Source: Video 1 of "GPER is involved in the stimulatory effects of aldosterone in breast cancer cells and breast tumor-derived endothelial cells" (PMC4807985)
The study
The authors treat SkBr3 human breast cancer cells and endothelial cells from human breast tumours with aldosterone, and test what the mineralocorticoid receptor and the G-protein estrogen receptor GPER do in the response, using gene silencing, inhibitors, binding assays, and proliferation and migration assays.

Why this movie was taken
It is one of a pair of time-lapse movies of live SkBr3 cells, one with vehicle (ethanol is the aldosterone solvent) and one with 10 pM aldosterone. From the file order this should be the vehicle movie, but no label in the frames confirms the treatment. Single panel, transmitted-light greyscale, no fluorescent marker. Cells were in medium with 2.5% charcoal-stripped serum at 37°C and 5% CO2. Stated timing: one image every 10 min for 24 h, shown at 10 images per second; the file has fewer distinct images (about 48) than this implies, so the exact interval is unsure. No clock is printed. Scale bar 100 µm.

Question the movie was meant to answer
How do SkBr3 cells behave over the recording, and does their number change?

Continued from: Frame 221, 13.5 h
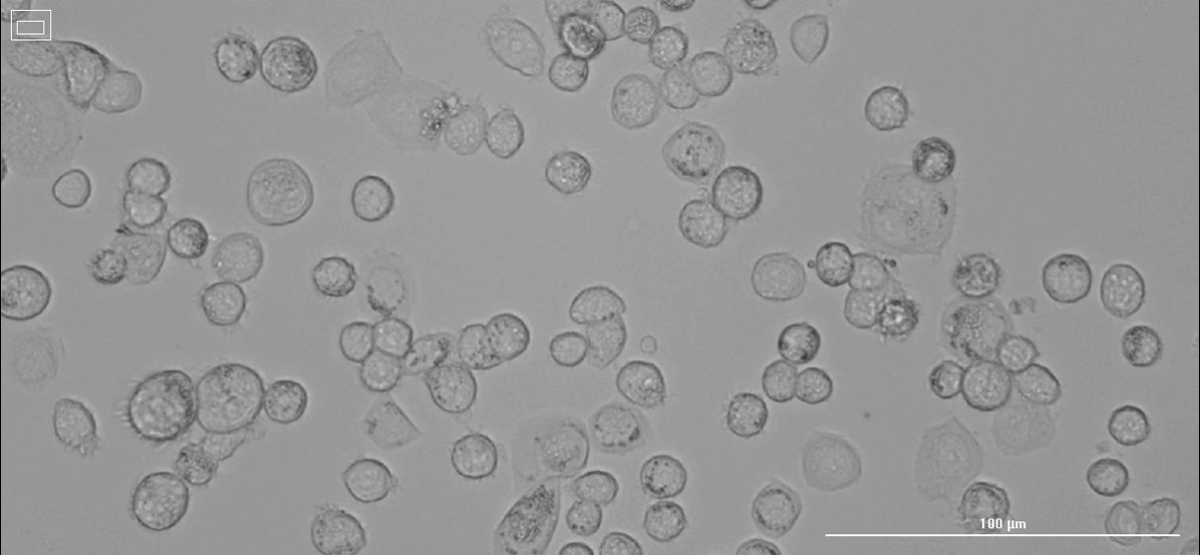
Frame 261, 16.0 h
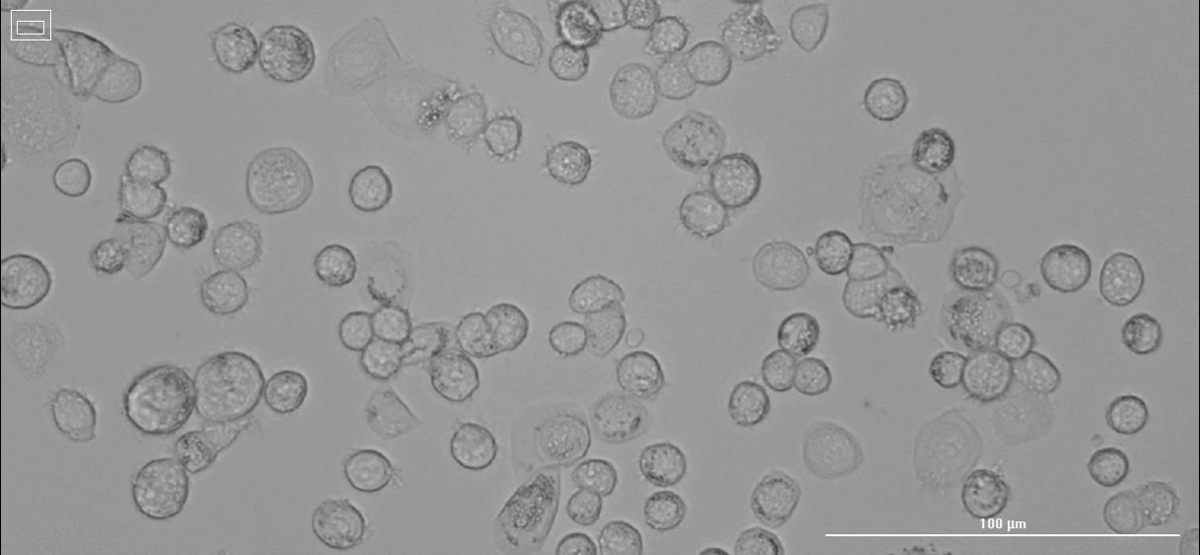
The anchored SkBr3 cells still keep their places and most of their contacts, and protrusive activity shifts from cell to cell rather than rising everywhere. The large ruffled cell carries its long hair-like projections until 14.0 h, shortens them by 14.3 h, and is nearly smooth by 16.0 h without leaving its neighbour. Meanwhile the pale round cell above that pair grows a short fringe from about 14.8 h. Such unsynchronised cycling probably reflects local actin remodelling or stress in each cell.

In the crowded group at the upper left corner, a pale rounded margin now shows beside the tapering middle cell, which has narrowed since about 8 h. This is probably a cell or lobe being uncovered from beneath it, since no cell rounded or furrowed there. The cell that retracted at the lower right edge stays compact and single.

Beside the granular debris, the oval cell at the end of the row becomes rounder and spiky and separates from its neighbour, probably by retracting its margin as the weak contact fails.

A bright, out-of-focus round cell appears at 14.3 h and is gone by 14.8 h, so it is another drifter. The blebbing cell bristles more again by 16.0 h, so its compact phase was not steady progress to fragmentation; its fate remains open. I see no division.

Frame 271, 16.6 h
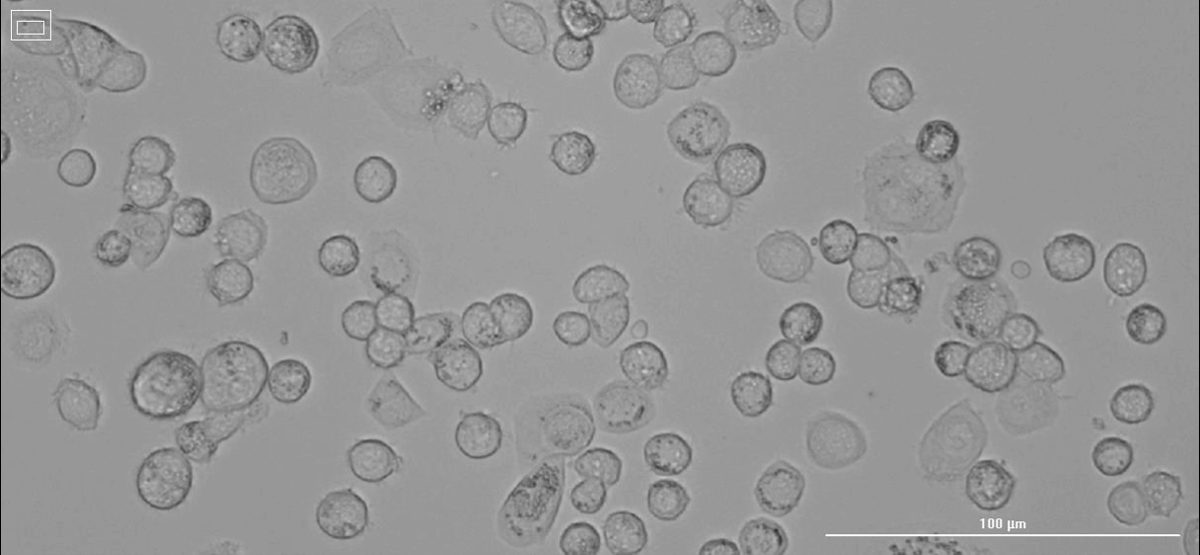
Several SkBr3 cells change the kind of protrusion they make while staying where they are. In the touching pair above the large cells, the upper cell trades its fine fringe for a thin, angular margin, and the lower one loses most of its hair-like projections and draws out a short point. This probably means that actin is shifting from filopodia or retraction fibres toward small lamellae with a few adhesion points, although focus could hide some fine hairs.

At lower right, the broad flat cell goes from a rounded sheet with a fuzzy edge to a narrower, angular one, probably by pulling in its margin between remaining adhesions. The outer end of the flattened partner in the angular pair becomes a small, faint, rounded lobe, perhaps a local protrusion or a part retracting.

The large ruffled cell stays smooth against its neighbour. The blebbing cell looks more compact again but remains intact, so its fate is still open. I see no division.

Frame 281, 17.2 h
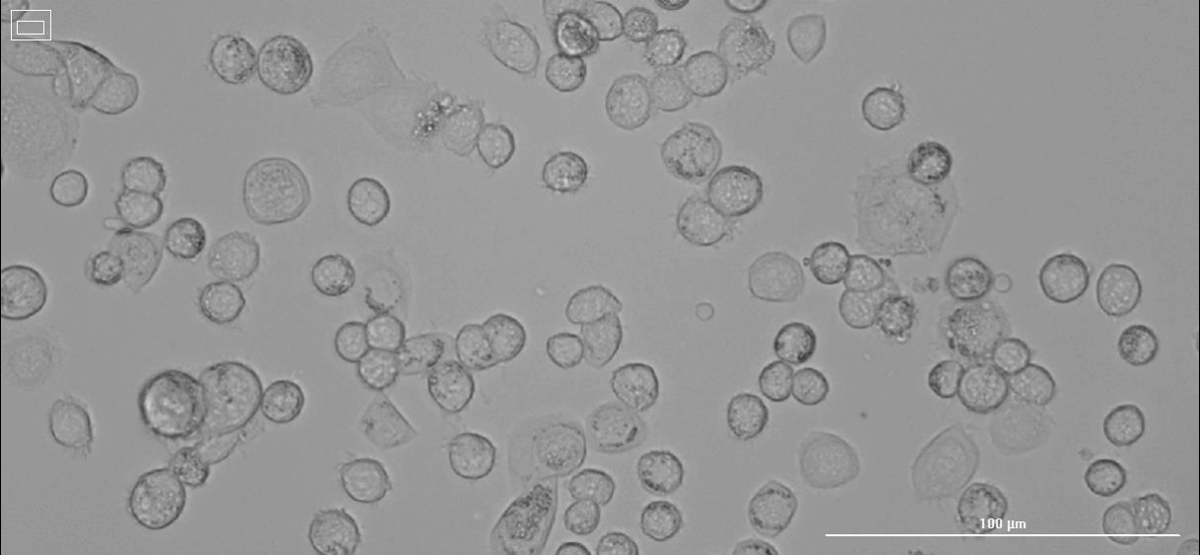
The large ruffled SkBr3 cell pushes closer against its large neighbour. Measured against other cells, its centre moves 3–4 µm and its margin now seems to overlap the neighbour, with a darker, sharper outline. The contact could be tightening through cortical contraction or new adhesion, but the cell's rounded form and the size of the step equally suit a passive roll of a weakly attached cell. The whole field is offset at the same time, but this cell made steps as large earlier while the field was still, so the offset does not decide between them.

Elsewhere several cells lose their fringes: the pale round cell beside the right-hand cluster becomes smooth, and the long projections in the cell trio shorten. An isolated round cell near the spread sheet grows spikes instead, so protrusion remains unsynchronised.

The vesicle lodged beside the central pair since 11.9 h has gone, and a similar one lies in the gap to its right, so it was only loosely caught. The blebbing cell loses most of its pale blisters but stays ragged and intact. I see no division.

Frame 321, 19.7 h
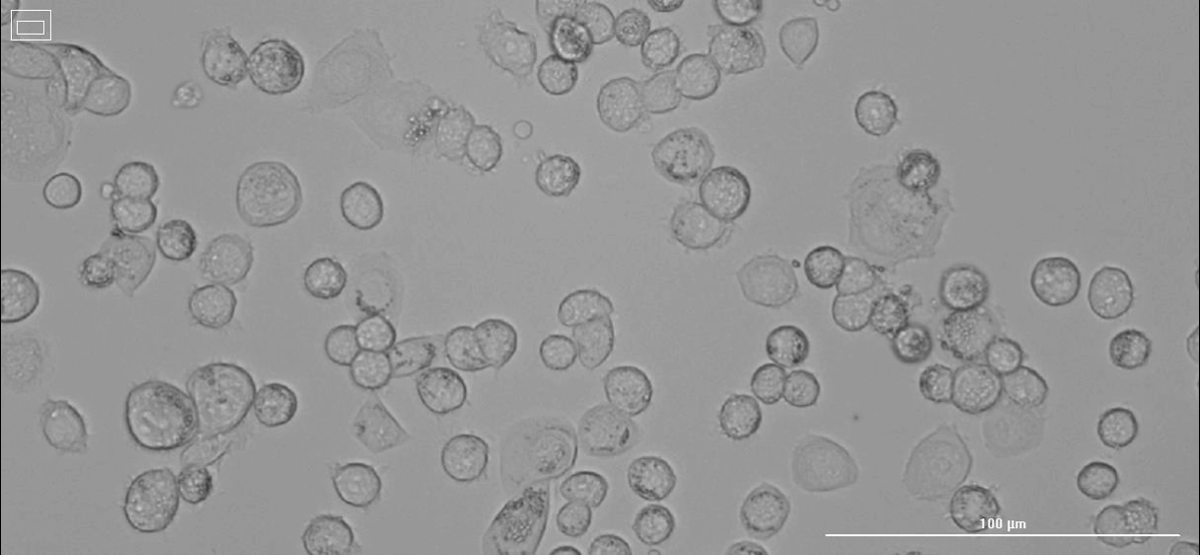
Several anchored SkBr3 cells change neighbours by moving a few micrometres, and others extend new margins. Beneath the large pair, the small cell of the angular pair lets go of its flattened partner between 17.2 and 17.8 h and moves about 6 µm to the side of the large oval cell it was already touching, so that contact outlasted the older one. In the far-right cluster, a round cell shifts about 2 µm and presses against the flat granular cell below it. E-cadherin-independent adhesion or simple crowding could hold such contacts.

The pale round cell beside the right-hand cluster, smooth at 17.2 h, is irregular by 18.0 h and has a thin, pointed edge by 19.7 h, while a member of that cluster becomes triangular, probably through actin-driven lamella growth pinned at a few adhesions. The elongated cell near the top edge also becomes jagged.

The large ruffled cell now lies side by side with its neighbour, paler and broader, with no clear overlap. The tightening I described at 17.2 h was therefore temporary, and a roll or change of height fits better than lasting new adhesion.

Round cells occupy several gaps at 18.0 and 18.5 h, then leave. Another touches the blebbing cell at 19.7 h; that cell has not shrunk, so this is probably a drifter. The blebbing cell remains intact. I see no division.

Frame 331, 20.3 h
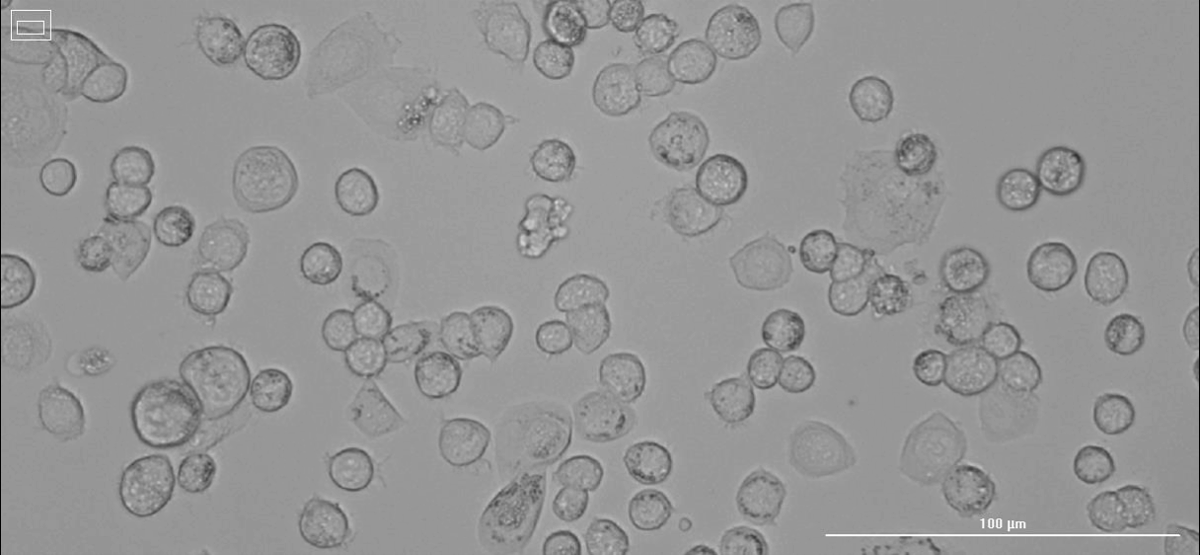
Loose SkBr3 cells and remains of dead cells are redistributed while most anchored cells keep their places. The round cell touching the blebbing cell has gone, supporting its identity as a drifter. Two full-sized round cells, about 12 and 14 µm across, now touch in an empty area at right. With no mother cell there beforehand, they probably drifted in rather than divided. A clump of pale vesicles, roughly one cell in bulk, appears in the central gap. It resembles apoptotic bodies, but the death itself was not seen here.

The large ruffled cell moves 4–5 µm around its neighbour's edge, seemingly overlapping it again with a darker outline. Rolling and crawling both remain possible.

Several attached cells change shape at this step. Beside the debris, the small dark-edged cell flattens into a broader, paler body with one outer point, probably by extending a thin margin. The round cell left of the spread cells becomes a tapered oval, and a granular cell near the top edge loses its long-standing ragged fringe and turns smooth and round. Left of the three-cell group at right centre, a round cell draws out a corner that reaches the group. The blebbing cell stays intact.

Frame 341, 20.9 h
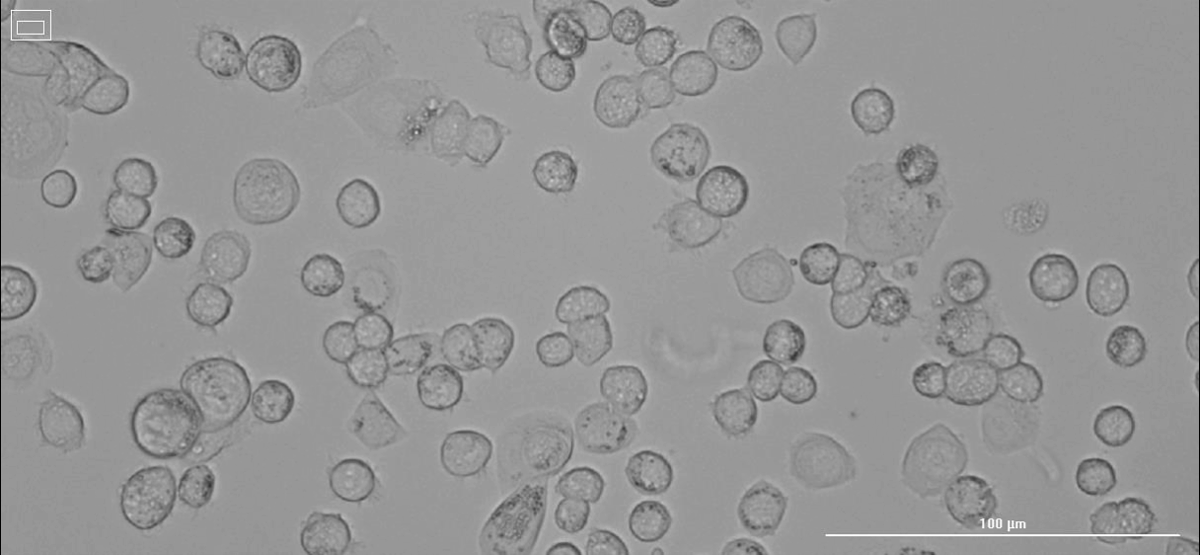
Loose SkBr3 cells and dead remains are redistributed again, while anchored cells hold their places. Both touching round cells at right have gone, which supports drift over division as their origin. A faint, granular oval about 12 µm long lies near their former place. One of them could have lysed there, but a similar pale body has vanished from the far left, so drifting debris is at least as likely. The vesicle clump has also left the central gap, so it was not adherent.

Among anchored cells, the oval cell beside the dark debris narrows and regains corners, so its flattening at 20.3 h was partly reversed. A ragged cell near the top edge extends more short projections, probably local actin-driven protrusion. The broad sheet beside the right-hand cluster keeps its area, and its adhesions look stable.

The large ruffled cell stays against its neighbour; both move only with the field. The blebbing cell remains intact. I see no division.

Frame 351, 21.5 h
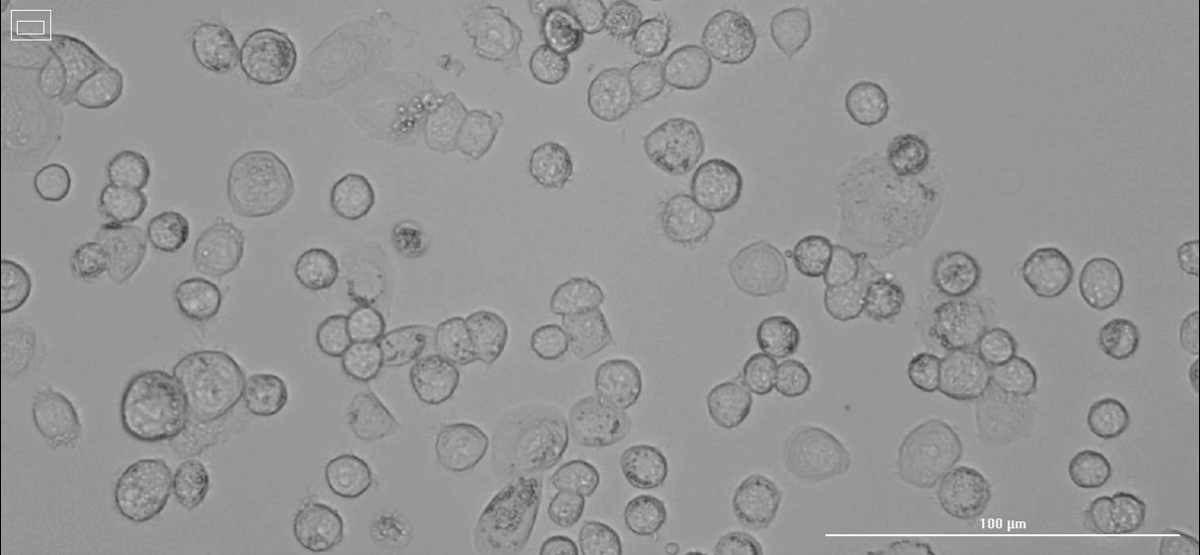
Some SkBr3 cells withdraw their margins while others flatten further, without travelling far. The flattened partner beneath the large pair changes most: its sharp, curved edge gives way to a mottled sheet with a fuzzy boundary. This probably means that it has thinned and spread, though loss of membrane integrity could look similar, and focus may contribute. In the trio at upper centre, the lower cell replaces its angular margin with a rounder body bearing fine spikes, probably retraction fibres left as its lamella pulled back. The broad cell at lower right also becomes rounder. In the upper-left corner group, the oval body beside the tapering cell now has a complete outline, so it looks like a separate small cell coming into view rather than a lobe.

The faint granular oval at right has gone, and two granular bodies about 10 µm across appear in gaps elsewhere. They have no apparent parent cells, so they are probably drifting dying cells or remains. That favours drift over lysis in place for the oval.

The large ruffled cell moves back about 3 µm along its neighbour's edge, still overlapping it, and the blebbing cell remains intact. I see no division.

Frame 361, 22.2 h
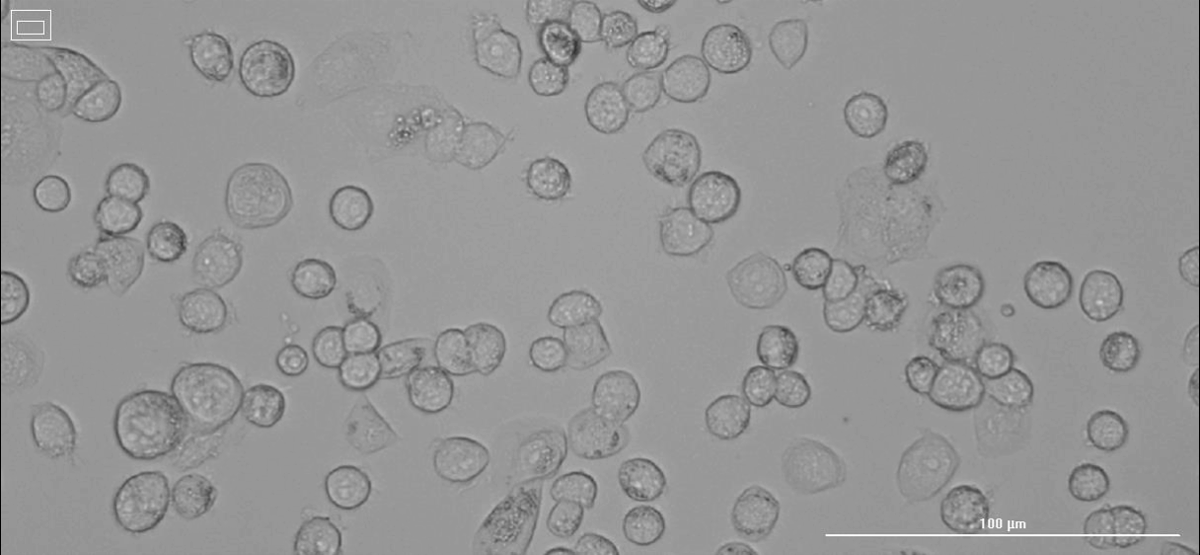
The SkBr3 cells keep remodelling their margins in place, and a long-lasting contact fails. In the touching pair near the upper left, the smaller cell becomes oval and a gap opens between it and its larger partner, probably as their narrow adhesion gives way. In the trio at upper centre, the lower cell regains a smooth, angular edge within about 40 min of rounding up, so its lamella is probably re-extending between surviving adhesions. The ragged cell near the top edge becomes angular and drawn out, and the oval cell by the debris extends a sharper outer point. Beneath the large pair, the flattened partner is now a narrower, streaked sheet; its persistence favours a thin living cell over membrane loss. The small cell that left it flattens, widening from about 10 to 12 µm and turning paler, so it is spreading at its new site.

A small round cell, about 9 µm across, appears with a string of vesicles in a gap left of the central cluster. No neighbour has shrunk to produce it, so it is probably a drifting, shrunken or dying cell. Both granular bodies seen at 21.5 h have gone, confirming that they were loose.

The large ruffled cell stays beside its neighbour, and the bristly blebbing cell is still intact. I see no division.

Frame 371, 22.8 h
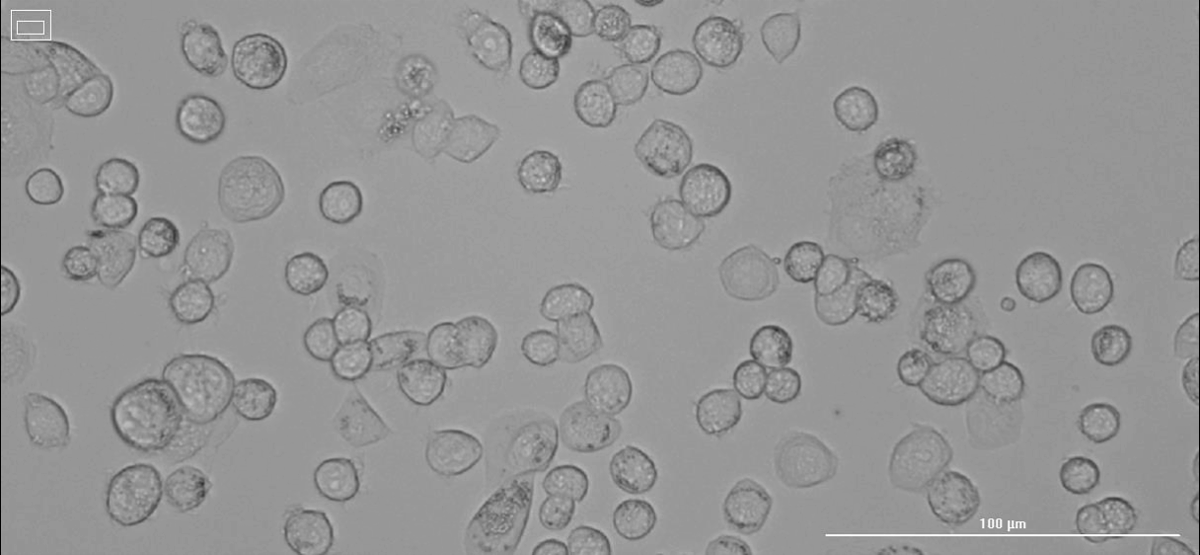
The anchored SkBr3 cells keep cycling their margins while loose cells are exchanged. A full-sized round cell, about 14 µm across, now lies above the large pale cell in the upper left, and a granular one touches the dark debris. No neighbour has shrunk or split, so both are probably drifters. The small round cell and its vesicles have gone, confirming that they were not attached.

Just left of centre, a pale cell loses its fringe and elongates until it meets the round cell below, which grows long fine hairs, probably filopodia or retraction fibres. In the upper-centre trio, the lower cell rounds up with spikes again while its upper partner becomes angular, so the lamella I thought was re-extending did not last.

The large ruffled cell shifts roughly 2 µm farther onto its neighbour, by rolling or crawling. The blebbing cell, blistered since the first images, is intact after almost 23 h and now carries short bristles rather than long blisters. That argues against rapid apoptosis but not against slow decline. I see no division.

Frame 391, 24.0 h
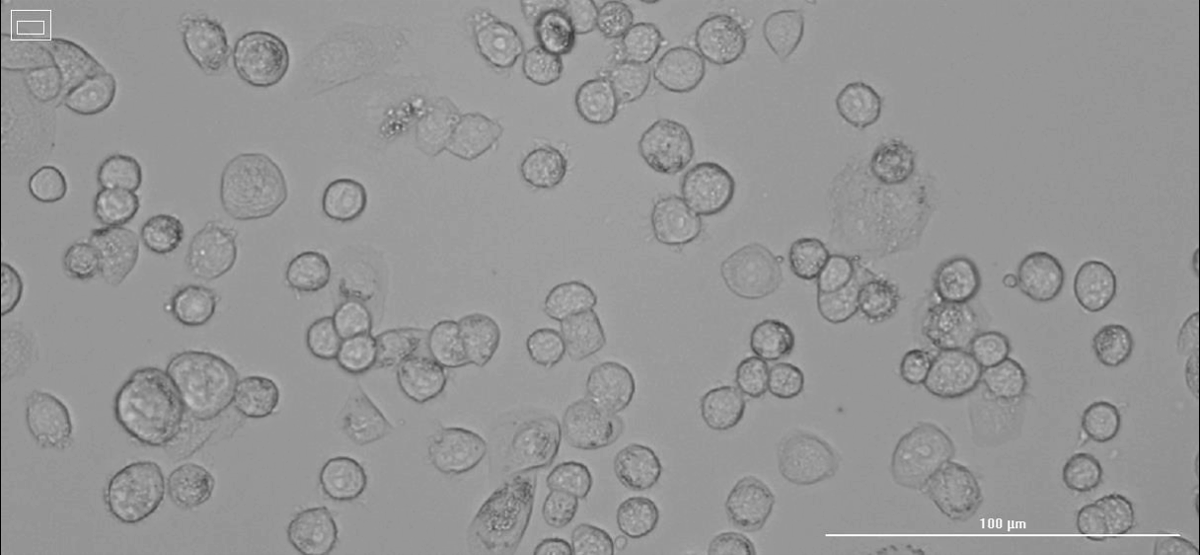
Anchored SkBr3 cells end the recording largely in place, still making and breaking weak contacts. Just left of centre, the pale cell and the round cell beneath it separate between 23.4 and 24.0 h. The pale cell rounds its lower end and regrows a knobbly fringe, while its partner loses most of its long hairs, so the contact probably failed as both margins retracted. At lower right the opposite has happened: a granular round cell lies against the broad flat cell and has lost much of its dark, fringed rim, so it is probably flattening onto the substrate beside it.

The visitors above the large pale cell and beside the debris have gone by 23.4 h, confirming drift. Two touching small round cells pass through a lower gap at that time and are gone by 24.0 h, again mimicking division. The large ruffled cell slides about 2 µm along its neighbour's edge and looks paler and broader, still overlapping it. The blebbing cell remains intact.

Anchored number has barely changed, and I saw no division. Low stripped serum probably slows cycling here, but this movie alone cannot show what aldosterone would change.

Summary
The SkBr3 cells behave as a sparse, weakly adherent population that remodels its edges but barely travels or multiplies. Most are round at 0.0 h and still round at 24.0 h; of 58 cells followed, 45 end within about 3 µm of where they began relative to the others. A few broad sheets persist, so the substrate permits spreading. Cells extend and withdraw fringes, hairs and thin margins out of step with one another, probably through local actin remodelling and a few adhesion points.

A minority moves and changes neighbours. The large ruffled cell starts about 10 µm from its neighbour, touches it by 4.3 h, separates by 7.4 h, touches again by 9.2 h and ends partly overlapping it; rolling and crawling both fit. A small cell beneath them leaves its flattened partner at 17.8 h for a large oval cell, about 11 µm in all. Loose cells and dead remains pass through repeatedly. One cell is blistered from the start yet still intact at 24.0 h. Loose, E-cadherin-independent adhesion (CDH1 is deleted in this line, PMC2361216) and limited growth signals could explain much of this, but neither was tested here.

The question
The movie answers this partly. The cells stay in place, remodel their margins and show no clear division; nearly all the same anchored cells are present at 0.0, 13.5 and 24.0 h. Total counts are unreliable because cells drift through: the round pair at 20.3 h is gone by 20.9 h. The one possible gain is a small cell that comes into view in the upper-left group from about 14 h, probably uncovered by a narrowing neighbour, though an unseen division cannot be excluded. The paired SkBr3 movie, the aldosterone one by file order, is sampled at a similar image spacing and shows unmistakable divisions: cells round up, furrow and leave two lasting daughters. Many cells there also end flat and elongated. Sampling should therefore not have hidden all divisions here. That contrast fits a proliferative effect of aldosterone, but the paired field starts more crowded and better spread, neither movie is labelled, and there is one of each.

Elapsed time is uncertain. The file holds 40 distinct images: about 37 min apart if they span 24 h, but only 6.5 h in all if taken every 10 min. A hundred cells doubling in two days would give about 40 divisions in 24 h but only about 10 in 6.5 h, so how strongly cycling is reduced depends on this.

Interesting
1. The blebbing cell is blistered at 0.0 h, swings between blisters and ruffles for roughly the first half, and carries short bristles from about 17 h, never fragmenting. This suggests sustained stress blebbing that subsides, or slow decline, rather than rapid apoptosis. Its persistence is clear; its cause is not. Annexin V, a caspase-3/7 reporter and a membrane-impermeant dye would separate these, and ROCK inhibition would test actomyosin dependence.

2. Protrusion is largely uncoupled from locomotion: the upper-centre trio switches between angular margins and spikes at 20.9–22.8 h without moving away. Adhesions may be too few or unpolarised to support traction. I am confident of the pattern, less of the mechanism. LifeAct and paxillin imaging on several matrix coatings, with traction measurements, would test it.

3. A few round cells, such as the large pair, are about 19 µm across beside many of about 12 µm, roughly fourfold in volume if spherical. They could be polyploid, arrested while still growing, or partly flattened. The size difference is clear; ploidy is a guess. DNA staining with three-dimensional volume measurement and a FUCCI cell-cycle reporter would decide.

